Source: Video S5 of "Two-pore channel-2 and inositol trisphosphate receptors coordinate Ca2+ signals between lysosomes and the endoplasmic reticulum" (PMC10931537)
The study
The authors use cell-permeable agonists of the lysosomal channel TPC2, and caged IP3 to open IP3 receptors on the endoplasmic reticulum, to ask whether and how the two calcium stores interact in cultured cells.

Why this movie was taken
It belongs to a set comparing IP3 uncaging alone with uncaging in the presence of TPC2 agonists; here probably TPC2-A1-P (30 µM), a mimic of PI(3,5)P2. HEK-293 cells are loaded with Cal-520 (green, brighter when cytosolic calcium rises), caged IP3 (0.5 µM) and EGTA-AM, a slow calcium buffer. A 1 s flash from a 405 nm laser releases the IP3; its time in the movie is not stated. TIRF microscopy shows only about 140 nm next to the coverslip. Recording was at about 50 frames per second; the printed clock runs from 0 to 31 s. Single panel. Scale bar 10 µm.

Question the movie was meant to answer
Does cytosolic calcium change during the recording, and if so where, when and how far does any change extend?

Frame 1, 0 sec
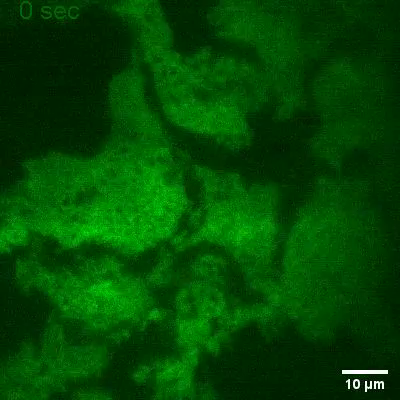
These HEK-293 cells keep cytosolic calcium low, near 100 nM in most cells, by pumping it out or into the endoplasmic reticulum, while lysosomes hold a smaller acidic store. IP3 opens receptors on the ER, and released calcium helps neighbouring receptors open, so a cluster can fire a brief local puff; if clusters recruit one another, a wave follows. EGTA-AM should weaken that recruitment by capturing calcium between clusters. TPC2 lets lysosomes release ions, and TPC2-A1-P, probably present here, favours its sodium-conducting mode over its calcium-permeable one. The experiment asks whether opening TPC2 alters what the ER releases when IP3 is uncaged.

At this moment the cells look quiet: Cal-520 fills each adherent footprint diffusely, with no sharp puff-like spot or wave front. Small dim patches within the footprints are probably organelles or membrane lifted off the glass. The brighter patch in one lower cell could be locally raised calcium, but closer adhesion or more dye is as likely, since TIRF brightness depends on all three and a single frame cannot separate them; the same applies to the dimmer cells. This frame therefore serves as a provisional baseline, and because the flash time is unstated, it cannot be assumed to precede uncaging.

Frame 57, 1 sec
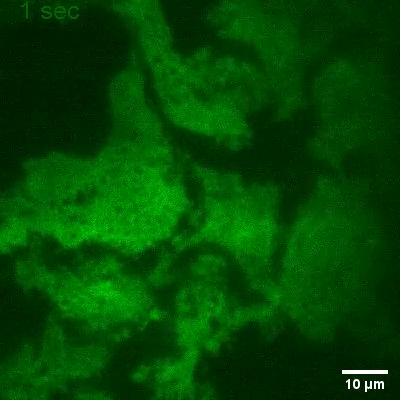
The cells hold cytosolic calcium steady through this first second, with release and leak probably balanced by pumping: Cal-520 keeps the same pattern in every footprint, and no spot or front rises above the flicker. If probable TPC2-A1-P has opened lysosomal channels, their output is either too small to move the dye near the coverslip or already part of this steady level.

The brighter patch in the lower cell stays in place with similar brightness. That argues against a single IP3-receptor puff, which in other work usually fades within a few hundred milliseconds, and favours closer adhesion or more dye, although sustained local calcium remains possible. The small dim patches also persist, as expected of organelles or lifted membrane. Very brief puffs could have been missed between the moments examined. Quiet cells suggest the flash has not yet raised IP3 enough to trigger visible release, but they do not show when it was given.

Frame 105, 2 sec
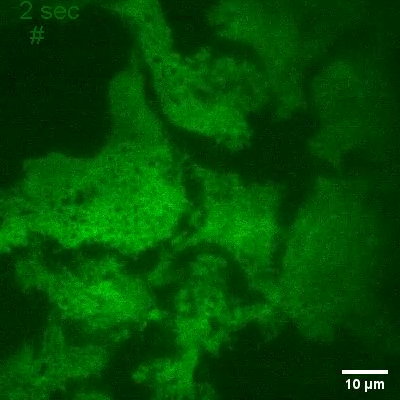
The cells still hold calcium at its resting level, but they may now be receiving the stimulus. A "#" has appeared under the clock, and although its meaning is not given, it probably marks the 405 nm flash. If so, light is cleaving the cage and IP3 is building up in the cytosol, and the preceding two seconds are a true pre-flash baseline.

No ER release is visible yet: Cal-520 keeps its earlier pattern in every cell, with no new spot or spreading front beyond the flicker. A delay would make sense. Uncaging takes up to a second to deliver its full dose, and other work indicates that an IP3 receptor opens only once all four subunits have bound IP3, with nearby calcium then promoting opening. EGTA probably slows the build-up between clusters. The lower cell's patch is unchanged, which further favours a standing feature of adhesion or dye over a puff.

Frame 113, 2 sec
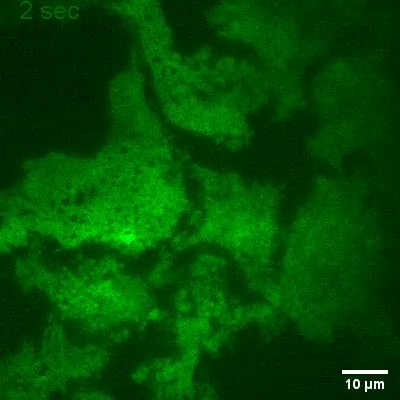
The ER has probably begun releasing calcium through small clusters of IP3 receptors, about 0.2 s after the mark came on. A compact Cal-520 spot, about 2 µm across, appears near the upper margin of the lower-left cell, with a broader, fainter rise in the right part of the large cell above it. Both fade within roughly a tenth of a second as a brighter spot flares at the large cell's lower edge. Such brief, scattered rises fit puffs: nearby receptors open together, then close while calcium diffuses away and is buffered. No front links the sites, so they probably fire independently, with EGTA limiting recruitment between them.

The "#" has gone after about 0.2 s, less than the 1 s flash described, so it may mark only the start of uncaging, and IP3 may still be arriving. A lysosomal contribution through TPC2 remains possible, but these rises cannot identify the store. The other cells remain quiet, and the lower cell's standing patch persists.

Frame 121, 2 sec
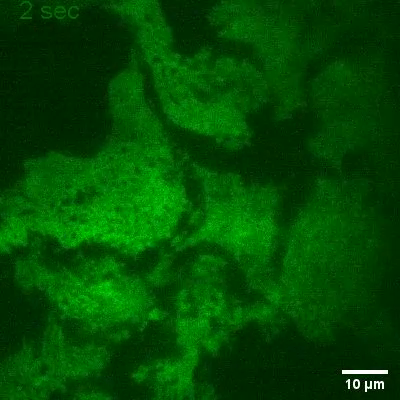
The puff at the large cell's lower margin ends without recruiting the rest of the cell. Cal-520 stays bright there for several hundredths of a second, then falls back to the level of the surrounding cytosol, all within about 0.2 s. A cluster of IP3 receptors has probably closed, leaving its calcium to dilute by diffusion, bind EGTA and be pumped back into the ER. The fast fall fits this: other work shows that EGTA speeds the collapse of local signals by mopping up calcium as it leaves the release site. IP3 has probably not run out, since it usually lasts for seconds.

No front leaves the site and no new spot appears beyond the flicker, so release remains local. The cell's right side stays brighter than its left, which may be residual calcium or simply closer adhesion. Neighbouring cells hold steady, with no sign so far that TPC2 has turned these puffs into a wave.

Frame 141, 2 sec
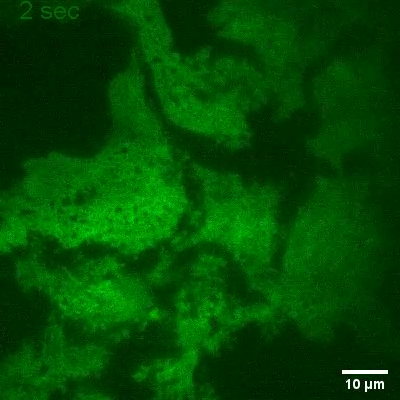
A new IP3-receptor cluster has probably fired inside the large cell, well away from the lower margin where the last puff ended. After a quiet spell of roughly a quarter of a second, Cal-520 flares in a compact patch 3-4 µm across. It falls almost to the surrounding level within several hundredths of a second, and the whole visible event lasts less than about 0.15 s. So rapid a rise and fall suggests that a few receptors opened together and soon closed, while diffusion and EGTA dispersed their calcium.

The return of release at a separate site supports the idea that enough IP3 remains to activate clusters independently. The pause and the lack of a front between the sites argue against a travelling wave. The flare borders a small dim patch, but an unlabelled organelle cannot be called a lysosome, so a TPC2 contribution stays open. The other cells remain steady, as does the lower cell's standing patch.

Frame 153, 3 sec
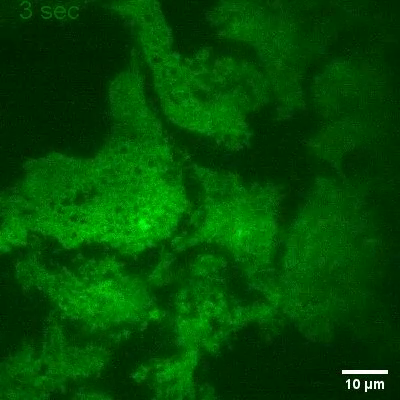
IP3-receptor clusters have probably now fired in two neighbouring cells, so the release machinery is active in more than one part of the culture. In the large cell, Cal-520 is flat at first, then jumps within about 80 ms to a compact spot roughly 2-3 µm across, some distance inside its lower-right margin. The spot holds its place and is still bright now. A sharp rise with no outward spread fits a few receptors opening together, with their calcium diluted and captured by EGTA a few micrometres away.

Just afterwards, a smaller, weaker spot appears in the adjoining cell, about 20 µm away. The cytosol between the two sites does not brighten in sequence, so a calcium wave is unlikely to have linked them; both cells probably received IP3 and their clusters opened by chance. The second spot needs to persist or fade like a puff to be certain. Elsewhere calcium is steady, and the store remains unidentified.

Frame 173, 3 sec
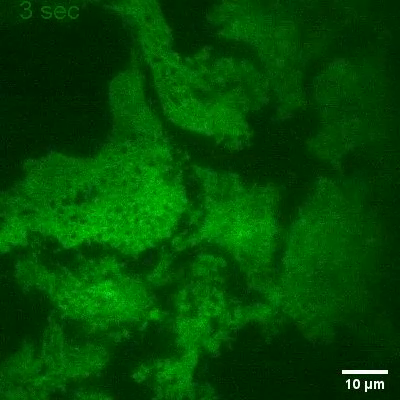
The large cell's IP3-receptor cluster shuts off quickly, and a different cluster then probably opens nearby. The Cal-520 spot inside the lower-right margin is gone in under a tenth of a second. Shortly afterwards a weaker flare, about 3 µm across, appears roughly 10 µm away toward the cell's upper-right side, and it too is gone within about 60 ms. The cytosol between the sites does not brighten in sequence, so separate puffs remain likelier than a wave, although a faint calcium rise, too small to see, could have primed the second cluster.

The adjoining cell's spot vanishes just as fast, which supports a small puff. The soft brighter area around it was already present before the flash mark, so closer adhesion or more dye explains most of it better than leftover calcium. The large cell then stays steady to the end, suggesting that pumps and EGTA are keeping pace with these isolated releases. TPC2's contribution still cannot be separated from the ER's.

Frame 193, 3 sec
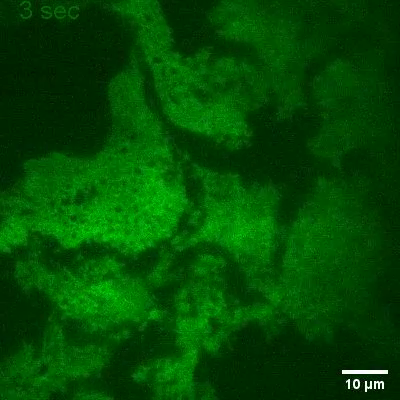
The IP3-receptor clusters are silent for about 0.4 s, and the cells keep cytosolic calcium steady. Cal-520 shows no new compact flare or advancing front in any cell. The two sites in the large cell that fired just before stay level with the cytosol around them. Pumps and EGTA have therefore probably cleared what those puffs released, with no visible build-up toward a wave.

Such gaps are expected if clusters open by chance. The pause does not show that IP3 has run out, and recently active clusters may also be briefly less able to reopen, as other work suggests.

The adjoining cell's soft brighter area is unchanged beyond the flicker, as expected of a standing feature such as closer adhesion rather than the tail of a puff. Nothing here points to a sustained TPC2-driven rise near the coverslip.

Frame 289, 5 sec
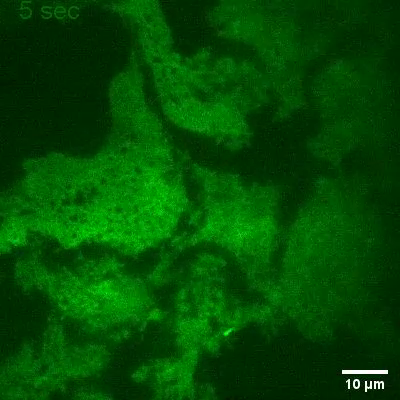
IP3-receptor clusters probably keep firing in several places over these two seconds, while bulk calcium stays near rest. After a faint spot in the lower-left cell just before 4 s, a clear Cal-520 flare about 3 µm across appears at 4.7 s in the large cell's upper extension, gone in roughly 0.1 s. At 5 s a spot 2-3 µm across opens at the same cell's far left margin and stays bright for about 0.2 s, longer than most here, which suggests that its channels stayed open or reopened. A weak spot follows in the adjoining cell. These sites lie tens of micrometres apart, so release-competent clusters are widely scattered and IP3 is still sufficient.

A sharper streak, about 2.5 µm long and under 1 µm wide, has just appeared at the edge of the lower central cell. Calcium trapped in a thin process could produce that shape, because a narrow space limits dilution, but a bright particle reaching the glass is also plausible. No wave or sustained TPC2-like rise is visible.

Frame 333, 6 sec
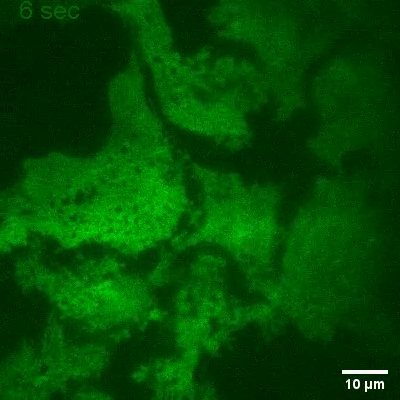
An IP3-receptor cluster in the large cell's interior probably fires at the end of this second. A Cal-520 spot about 2.5 µm across appears at 6.6 s and has almost faded now, less than 0.1 s later. It lies about 2.5 µm from the spot that flared at 2.8 s, so either the same small region has released again or a close neighbour has opened. Elsewhere calcium stays near rest, with no front, and the far left site remains level with its surroundings. Enough IP3 is therefore still present more than four seconds after the presumed flash.

The streak at the lower central cell's edge rose and faded within about 0.2 s without moving along or away from the edge, leaving no brightening in the cytosol beside it. Rising and falling in place suits calcium confined in a thin process, but a particle briefly entering the thin TIRF layer could look similar.

The lower cell's patch persists, with no sustained TPC2-like rise near the coverslip.

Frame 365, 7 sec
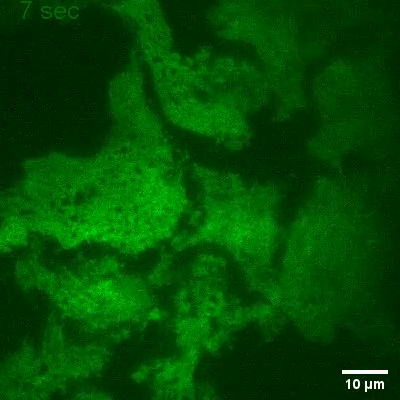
The cells keep calcium near its resting level for roughly another 0.7 s, with no clear release. Cal-520 holds the same pattern in every cell, and the large cell's interior site, which fired just before, has returned to the level of its surroundings. A few spots in the lower cells rise faintly for an instant, but barely above the flicker.

With a clear puff somewhere in the field about once a second or more since the early burst, a gap this short is expected by chance. It does not show that IP3 is running down or that the ER is emptying; a few local puffs should release only a small part of the store, and pumps would return much of it.

The adjoining cell's soft brighter area and the lower cell's patch remain, still best read as standing features. If TPC2 is open, its output is not building into a visible rise near the coverslip.

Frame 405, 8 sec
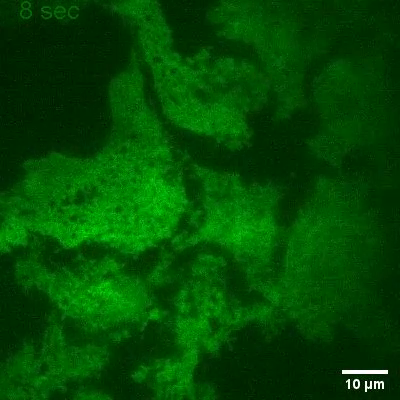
The lower central cell probably releases calcium again from a fixed place at its edge. At 7.6 s the sharp streak flares once more, with the same slant and within about half a micrometre of where it appeared near 5.8 s, and it fades within about 0.1 s. A drifting particle is unlikely to return to the same spot in the same orientation. A cluster of IP3 receptors opening inside a thin process fits better: the narrow space would hold calcium in a line and keep it bright until it diffused away or was bound by EGTA. The dye cannot say whether ER or lysosome supplied it.

The large cell and its other neighbours stay near rest, and no front leaves the streak. This quiet does not show that TPC2 is closed: sodium flow through it would not brighten this dye, and a small calcium leak could be buffered before reaching visible levels.

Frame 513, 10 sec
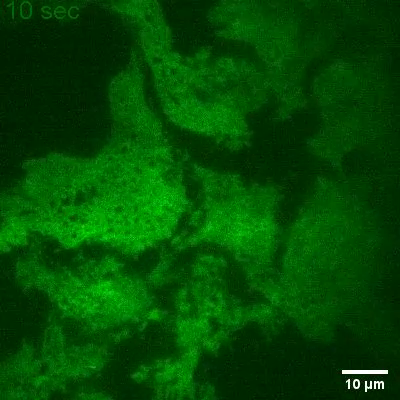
An IP3-receptor cluster has probably fired in the cell adjoining the large one. At 8.8 s Cal-520 flares there in a spot about 3 µm across with a fainter halo, brightest at its centre as expected for calcium diffusing from a small source. It is gone within about 0.1 s and stays inside that cell. A much fainter spot appears at the same moment near the edge of the large cell to its right, about 13 µm away; with no front between them, coincidence is likelier than recruitment. At 10.1 s a weaker flare appears at the lower-left cell's upper margin.

Enough IP3 therefore remains for openings in different cells some seven to eight seconds after the presumed flash.

The adjoining cell's flare lies within about half a micrometre of its weaker spot at 3 s, so the same anchored cluster has probably reopened. Closer adhesion there would also make its puffs easier to see. Whether TPC2 primes this site cannot be told.

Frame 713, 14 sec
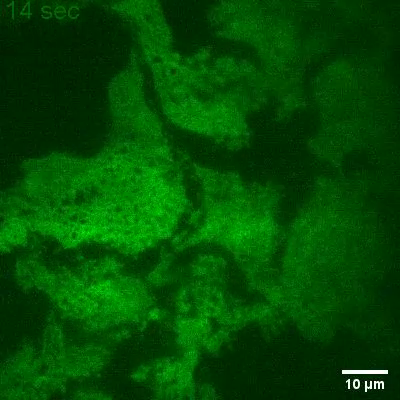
IP3-receptor clusters in the large cell and its upper neighbour probably fire one after another over these four seconds. Cal-520 flares in the upper cell at about 12.1 s and again at 12.3 s. In the large cell, several weaker spots precede two strong ones on the right side, at 13.8 and 14.0 s, each 3-4 µm across and gone within 0.1 s. The first lies where the broad rise appeared just after the flash mark, the second where a flare was seen at 3.2 s, so both regions have reopened. In other HEK cells, puffs recur at immobile sites (PMC5702060).

A spot near the base of the large cell's upper extension then glows for about 0.3 s and is still bright now, so calcium is entering for longer or in repeated openings.

The two strong flares are only about 0.2 s and 6 µm apart, so weak priming is possible, but no front links them. Release about ten seconds after the presumed flash is clearly not exhausted.

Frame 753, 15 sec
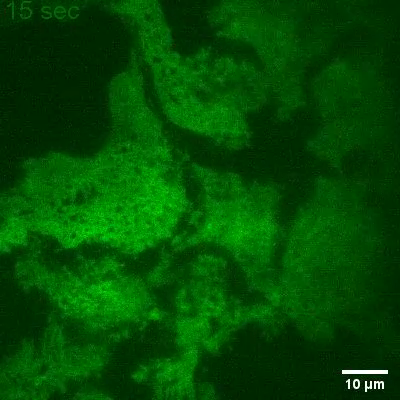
The spot at the base of the large cell's upper extension goes dark early in this interval, having lasted about 0.3 s, and the cells then hold cytosolic calcium near its resting level for roughly another 0.6 s. Its receptors have probably closed, leaving diffusion, EGTA and pumps to clear the calcium. Most puffs here are over in about 0.1 s, so this one probably involved longer or repeated openings. Elsewhere Cal-520 keeps its pattern, with only faint momentary rises in the large cell that barely exceed the flicker, and no front appears.

After the strong flares just before, this pause is short enough to be chance, and it does not show that IP3 has fallen. The lower cell's patch and the adjoining cell's soft brighter area persist, and no sustained rise attributable to TPC2 appears near the coverslip.

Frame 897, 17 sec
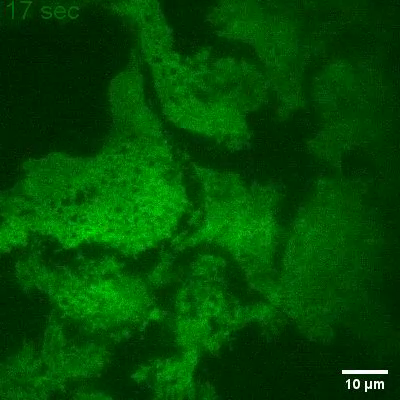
IP3-receptor clusters in the large cell probably fire three clear puffs in these three seconds. At 15.7 s Cal-520 flares strongly in the interior, in a spot 3-4 µm across gone within about 0.1 s, exactly where a weaker puff appeared at 6.6 s. At about 17.5 s the site at the base of the upper extension glows again for roughly 0.2 s, once more longer than most. At 17.9 s a bright spot about 3 µm across flares at the lower margin, some 6 µm from the margin puff seen just after the flash mark, and it has already almost faded. A fainter spot accompanies it in the cell at the lower-left corner.

The reuse of two sites suggests anchored clusters that recover and reopen, and the slow site keeping its longer time course hints that clusters differ in how their channels close. Bulk calcium does not climb, so EGTA and pumps still keep these releases apart, and no TPC2-like sustained rise appears.

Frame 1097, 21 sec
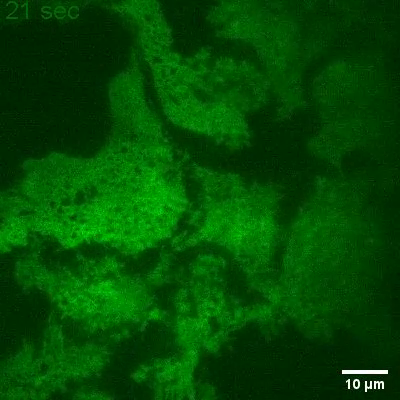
The large cell's lower-margin cluster has closed, and puffs probably continue at other sites at a low rate. At 18.7 s Cal-520 flares again at the interior site that fired at 6.6 and 15.7 s, in a spot about 2.5 µm across gone within 0.1 s. A pause of about two seconds without a clear spot follows. Near 21.1 s the large cell's far left end brightens for roughly 0.3 s, and at almost the same moment the adjoining cell's site flares, close to its spots at 3 and 8.8 s. The two are about 50 µm apart, so coincidence is the simplest reading.

Reuse of the same places over many seconds points to a limited set of responsive clusters, as reported for HEK cells (PMC5702060), rather than release from anywhere on the ER. IP3 evidently still suffices 19 s after the presumed flash. Bulk calcium does not climb, so any calcium leaving lysosomes through TPC2 remains too small, or too well buffered, to register near the coverslip.

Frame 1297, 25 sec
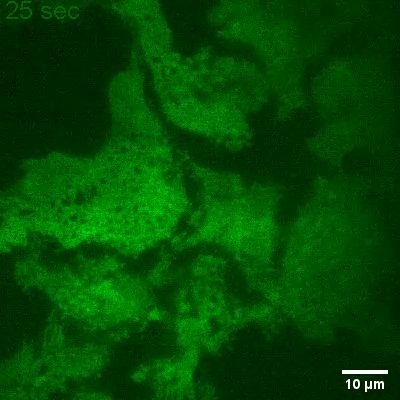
IP3-receptor clusters in at least three cells probably fire during these four seconds, 21 to 24 s after the presumed flash. At 23.2 s two Cal-520 spots appear together inside the large cell, about 6 µm apart, the stronger one 2-3 µm across; openings this close could be coincidence or brief recruitment of a neighbour. At 24.1 s a bright spot flares in the adjoining cell, about 5 µm from its earlier site, where a faint flicker had appeared at 22.8 s. A flare in the cell at the lower-left corner follows at 24.8 s, and another in the large cell's lower interior at 25.1 s. All fade within about 0.2 s.

Release is no rarer here than in the preceding seconds, which argues against IP3 having fallen below what clusters need.

No wave or steady climb appears, so any calcium leaving through TPC2 is not accumulating visibly near the coverslip. Slow dye bleaching could hide a very small climb, and sodium flow would not show at all.

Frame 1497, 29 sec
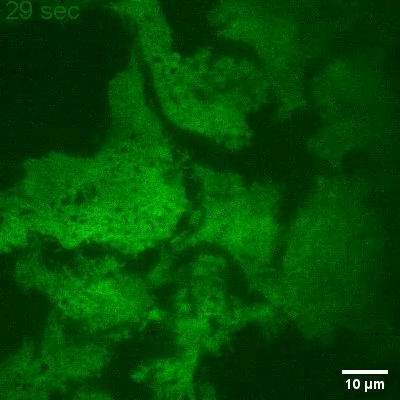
IP3-receptor clusters probably still fire 24 to 28 s after the presumed flash. Two weak Cal-520 spots appear in the large cell near 26.4 s, and the sharp streak at the lower central cell's edge flares again at 26.5 s, in the same place and slant as at 5.8 and 7.6 s. This third bright return makes a drifting particle very unlikely and supports a fixed release site in a thin process. At 27.4 s a spot 2-3 µm across flares on the large cell's upper-right side, near the site used at 3.2 and 14.0 s, with a weaker one lower in the cell 0.1 s later. The cells are then quiet to 29 s.

Release has not visibly run down after its early burst, so enough IP3, or a longer-lived analogue if one was caged here, probably remains.

No wave or sustained climb has developed. If TPC2-A1-P is present, it has not turned these puffs into cell-wide release; whether it changes their number or size requires comparison with cells given IP3 alone.

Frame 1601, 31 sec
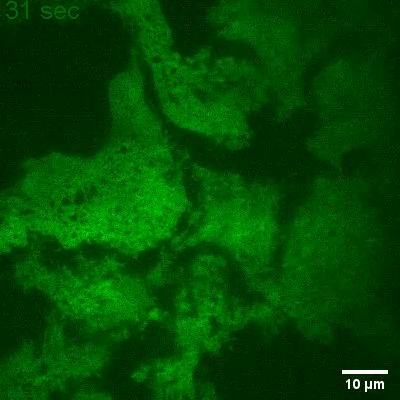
IP3-receptor clusters probably continue to open weakly in the last two seconds, while bulk calcium ends near its starting level. Small Cal-520 spots appear at about 30 s at the large cell's right edge, at 30.4 s in the cell at the lower-left corner, and at 30.8 and 31.6 s inside the large cell, each gone within about 0.1 s. A broader, softer patch is still brighter in the large cell's upper extension as the recording stops. The cells' slow dimming by a few per cent is probably bleaching.

Across the movie, calcium changes only in scattered spots, mostly 2-4 µm wide and mostly over within 0.1-0.3 s. They burst just after the flash mark and then continue at one or two per second across the field to the end, often at reused sites. This fits IP3-receptor clusters opening independently while EGTA and pumps clear what they release. The store is inferred, because TPC2 agonists alone can also evoke puff-like signals (PMC9346130). No wave or lasting rise appears near the coverslip.

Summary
HEK-293 cells keep cytosolic calcium low by pumping it out or into the ER. IP3 opens clustered ER receptors, and calcium from one cluster can excite others unless EGTA captures it first. For the first two seconds the cells were steady, with no clear spot. A "#" at 2 s probably marks the start of uncaging. About 0.2 s later, brief Cal-520 spots, mostly 2-4 µm across, began in the lower-left and large cells, and by 3 s in the adjoining cell. Seven appeared in about the first second; spots then continued at roughly one or two per second across the field to 31 s, about 45 in all, in at least five cells. Most faded within 0.1-0.3 s, and none visibly spread into a wave. Several sites fired repeatedly. Bulk calcium stayed near its starting level. This fits anchored clusters opening independently, with EGTA and pumps keeping them apart. Release did not visibly run down, so an effective level of IP3 probably lasted throughout.

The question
Calcium does change, but only locally and briefly, from about 2.2 s to the end of the recording. The 0, 6, 15 and 31 s frames above show similar overall patterns, supporting the absence of a lasting rise; single frames mostly fall between puffs, so they give the false impression that release stopped. The movie answers where, when and how far fairly clearly near the coverslip, although events shorter than about 60 ms could still be missed. The mark's meaning is inferred, but the other recordings in the set carry it at the same clock time. The movie cannot show whether TPC2 contributed. The treatment is uncertain, there is no labelled IP3-only comparison here, and in HEK-293 cells TPC2-A1-P alone evokes occasional puff-like signals (PMC9346130), so shape does not identify the store. The last recording of the set shows a cell-wide climb that this one lacks.

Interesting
1. Several places fired again and again: an interior site in the large cell at 6.6, 15.7 and 18.7 s, its upper-right side at 3.2, 14.0 and about 27 s, and the adjoining cell at 3, 8.8 and 21 s. About 20 spots lay within 1 µm of another, against about four expected if positions were scattered locally. Anchored receptor clusters, as described in other cells (PMC5702060, PMC8302619), are the likely reason. Confidence in site reuse is fairly high; that the sites are tethered IP3 receptors is a guess that tagged receptors would test.

2. A sharp streak at the lower central cell's edge flared at 5.8, 7.6 and 26.5 s in the same place and slant. Calcium released inside a thin process is likelier than a particle. Confidence is moderate. A membrane label and an ER label there would show whether a process containing ER exists.

3. The site at the base of the large cell's upper extension glowed for 0.2-0.3 s at 14.1 and 17.5 s, while most puffs ended in about 0.1 s. In other HEK cells, puffs carried by type 2 receptors alone last longer (PMC6127726), so receptor mix could differ between sites; repeated openings are an alternative. Confidence in the cause is low. Recording this site at full frame rate, with receptor subtypes knocked out, would help.

